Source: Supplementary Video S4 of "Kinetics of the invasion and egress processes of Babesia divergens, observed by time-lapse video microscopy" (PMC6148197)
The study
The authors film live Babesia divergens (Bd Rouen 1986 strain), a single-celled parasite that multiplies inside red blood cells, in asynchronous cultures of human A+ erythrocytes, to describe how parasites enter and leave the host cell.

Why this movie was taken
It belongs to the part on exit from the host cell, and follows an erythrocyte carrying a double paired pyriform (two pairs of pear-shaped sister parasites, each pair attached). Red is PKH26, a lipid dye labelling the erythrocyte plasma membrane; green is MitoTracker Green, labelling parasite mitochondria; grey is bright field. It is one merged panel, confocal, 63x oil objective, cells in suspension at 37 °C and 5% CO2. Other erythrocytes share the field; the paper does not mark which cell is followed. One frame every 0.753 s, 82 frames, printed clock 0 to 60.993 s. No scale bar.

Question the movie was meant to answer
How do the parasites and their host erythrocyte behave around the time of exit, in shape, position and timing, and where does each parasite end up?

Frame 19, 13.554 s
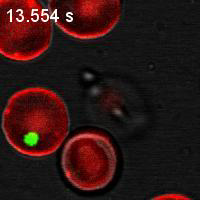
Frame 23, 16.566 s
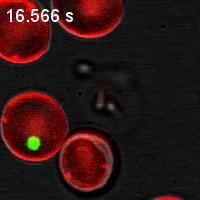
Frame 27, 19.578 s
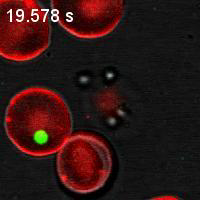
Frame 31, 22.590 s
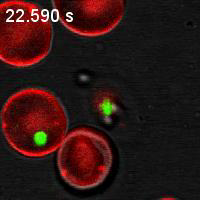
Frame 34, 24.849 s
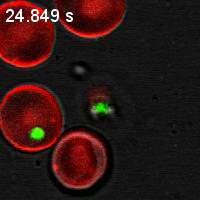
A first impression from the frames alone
Lysis does not equal release: the ghost seems to hold three of four parasites, which leave one at a time. Seen: after host contrast collapses, one parasite is outside by about 10.5 s, but three stay within a rounded bright-field shell. They cluster, reorient and run to its edge. One goes to the edge facing the uninfected erythrocyte at about 21-22 s and comes back. A second leaves only at 30.9-31.6 s, and two are still in or beside the shell at the end. Inference: opening the host to haemoglobin and opening a parasite-sized door may be separate steps, with the spectrin-backed shell acting as a cage that each parasite must leave through a small hole. This would delay invasion, since two parasites sit beside a fresh cell for about 30 s without entering. Parasite-parasite adhesion, or parasites lying above or below the ghost, are alternatives.

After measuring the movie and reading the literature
Some parasites stay with the burst red cell
After the red cell empties, three of its four parasites linger at its pale shell, but this single-plane movie cannot show whether they are inside it or stuck to its outside, and the source paper already reports it as one released and three "retained within or trapped outside".

The decisive tests are missing: there is no z-stack, no skeleton label, and the shell edge is too faint to test for parasites bouncing off it. The one substitute I could run gave a mixed answer.

What is seen, in one host cell: the red rim vanishes between two frames at 9-10 s, a small round disc replaces it and pales to a faint shell. One parasite is outside by 10.5 s. Three stay near the shell, one makes a brief excursion towards the uninfected neighbour at 21-22 s, and one leaves at 31 s. That sequence is real.

What is not seen is that the three are inside. From frame 14 the ghost is out of the confocal plane: neighbours keep red rims, but red at the shell's radius is essentially zero and only a central haze remains. The second parasite, P2, is sharply green from 20.3 s, so parasite and wall are in different planes. I narrowly prefer P2 being outside, moving over the ghost. In frames 33-37, 70-88% of its green lies beyond the haze's half-maximum contour. Against this, in frames 29-32 only 6-29% does, and its green area and brightness differ from when it swims free. The last two parasites cannot be placed. P1 lies outside but stays about one shell radius away for 15 s, so it probably counts as 'trapped outside'.

The wider idea, that a host can empty while parasites remain, is seen in three of the five other movies opened: S3 (one of two parasites retained, green inside the ring in 45 of 80 frames), S5 (three of four, 23 of 23 frames) and S9 (one late exit). S7 and S2 were not scored.

It is not new. Fig. 3b describes this movie as one merozoite released and three 'retained within or trapped outside'; Fig. 5 counts retained and trapped parasites, and Fig. 6 draws a parasite left in a paling host. A 2026 study of this species separates the steps directly: with actin blocked, the host is permeabilised but parasites do not escape, and the permeabilised red cell stays intact. In B. bovis, however, the same drug also obstructed rupture.

The 'small door' is untested. Fig. 4b, with three merozoites leaving successively from one side, would fit it; Fig. 4d, with exits on different sides, would not. Delayed invasion is also untested, because the two parasites near the fresh cell are out of plane.

In short: an ordinary, already reported outcome, in a movie whose focus cannot tell inside from outside.

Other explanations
1. P2 outside, P3 and/or P4 inside: about 35%. For: wall not in P2's plane. Against: P2 overlaps the haze almost wholly in frames 29-32.
2. All three outside, held by adhesion to ghost or each other: about 25%. For: P1 stays one shell radius away; the freed S3 sister hovers at about 1.3-1.7 radii for tens of seconds; the paper scores 'trapped outside' parasites. Against: nothing in the pixels excludes P3/P4 being inside.
3. All three inside, as the first reader says: about 20%. For: projection within the shell; true retention in S3 and S5. Against: P2 runs at or beyond the rim in frames 17-27, and the wall is out of its plane.
4. P2 inside until 30 s with P3 and/or P4 outside: about 20%.
Mechanism 'cage with a small door': untested. For: Fig. 4b shows three merozoites leaving one tetrad from the same side in succession at 28, 29 and 32 s, as a shared opening would give. Against: Fig. 4d/S9 shows four leaving from different sides. No skeleton label.
Delayed invasion by caging: untested; P3/P4 are out of plane, so contact with the fresh cell is not shown.
Stain loss instead of defocus: unlikely; red haze rises to about 134-136 in frames 51-52 and neighbours keep their rims.

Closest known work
PMC6148197 (source; opened): same movie and same observation; no cage mechanism. Nothing new is left at the level of the observation.
PMC12872469 (B. divergens egress, 2026; opened in passages): nearest outside result. Host rounding probably from permeabilisation, parasites then escape, mean 1 +/- 2.4 s (n=28); cytochalasin D-treated parasites permeabilise but do not escape; phalloidin shows the permeabilised red cell stays intact, unlike P. falciparum. Same two-step idea, tested directly; differs in induced egress and in reporting a much shorter mean delay than the long retentions in S3 and S5. Left as new: only the unproven possibility that a parasite lingers on the outside of its ghost in S4. Preprint PMC10002801: abstract only.
PMC3323635 (B. bovis; opened in passages): cytochalasin D blocks egress, but there host rupture was also obstructed, which goes against a clean two-step split in that species.
PMC5612957 (P. falciparum; opened in passages): membrane perforation precedes egress; heparin traps merozoites.
PMC8167364 (abstract only): SERA6 cleaves beta-spectrin for rupture in P. falciparum.

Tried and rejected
Automated bright-field shell fitting locked onto neighbours after about frame 23; discarded, shell size read by eye from averages. Haze centre contaminated by the neighbour from frame 38; later distances in a check unused, and a check used a narrower window there with very weak haze (6-11 grey levels), so frames 38-41 carry little weight. My earlier argument that P2 is 'just as crisp' in both places was weakened: area and peak differ significantly (successive frames are not independent, so p values are only indicative). S7 as a control for a parasite inside a defocused ghost failed because no green parasite was there. Edge pile-up or reflection not tested. First imaging script failed on a missing module.

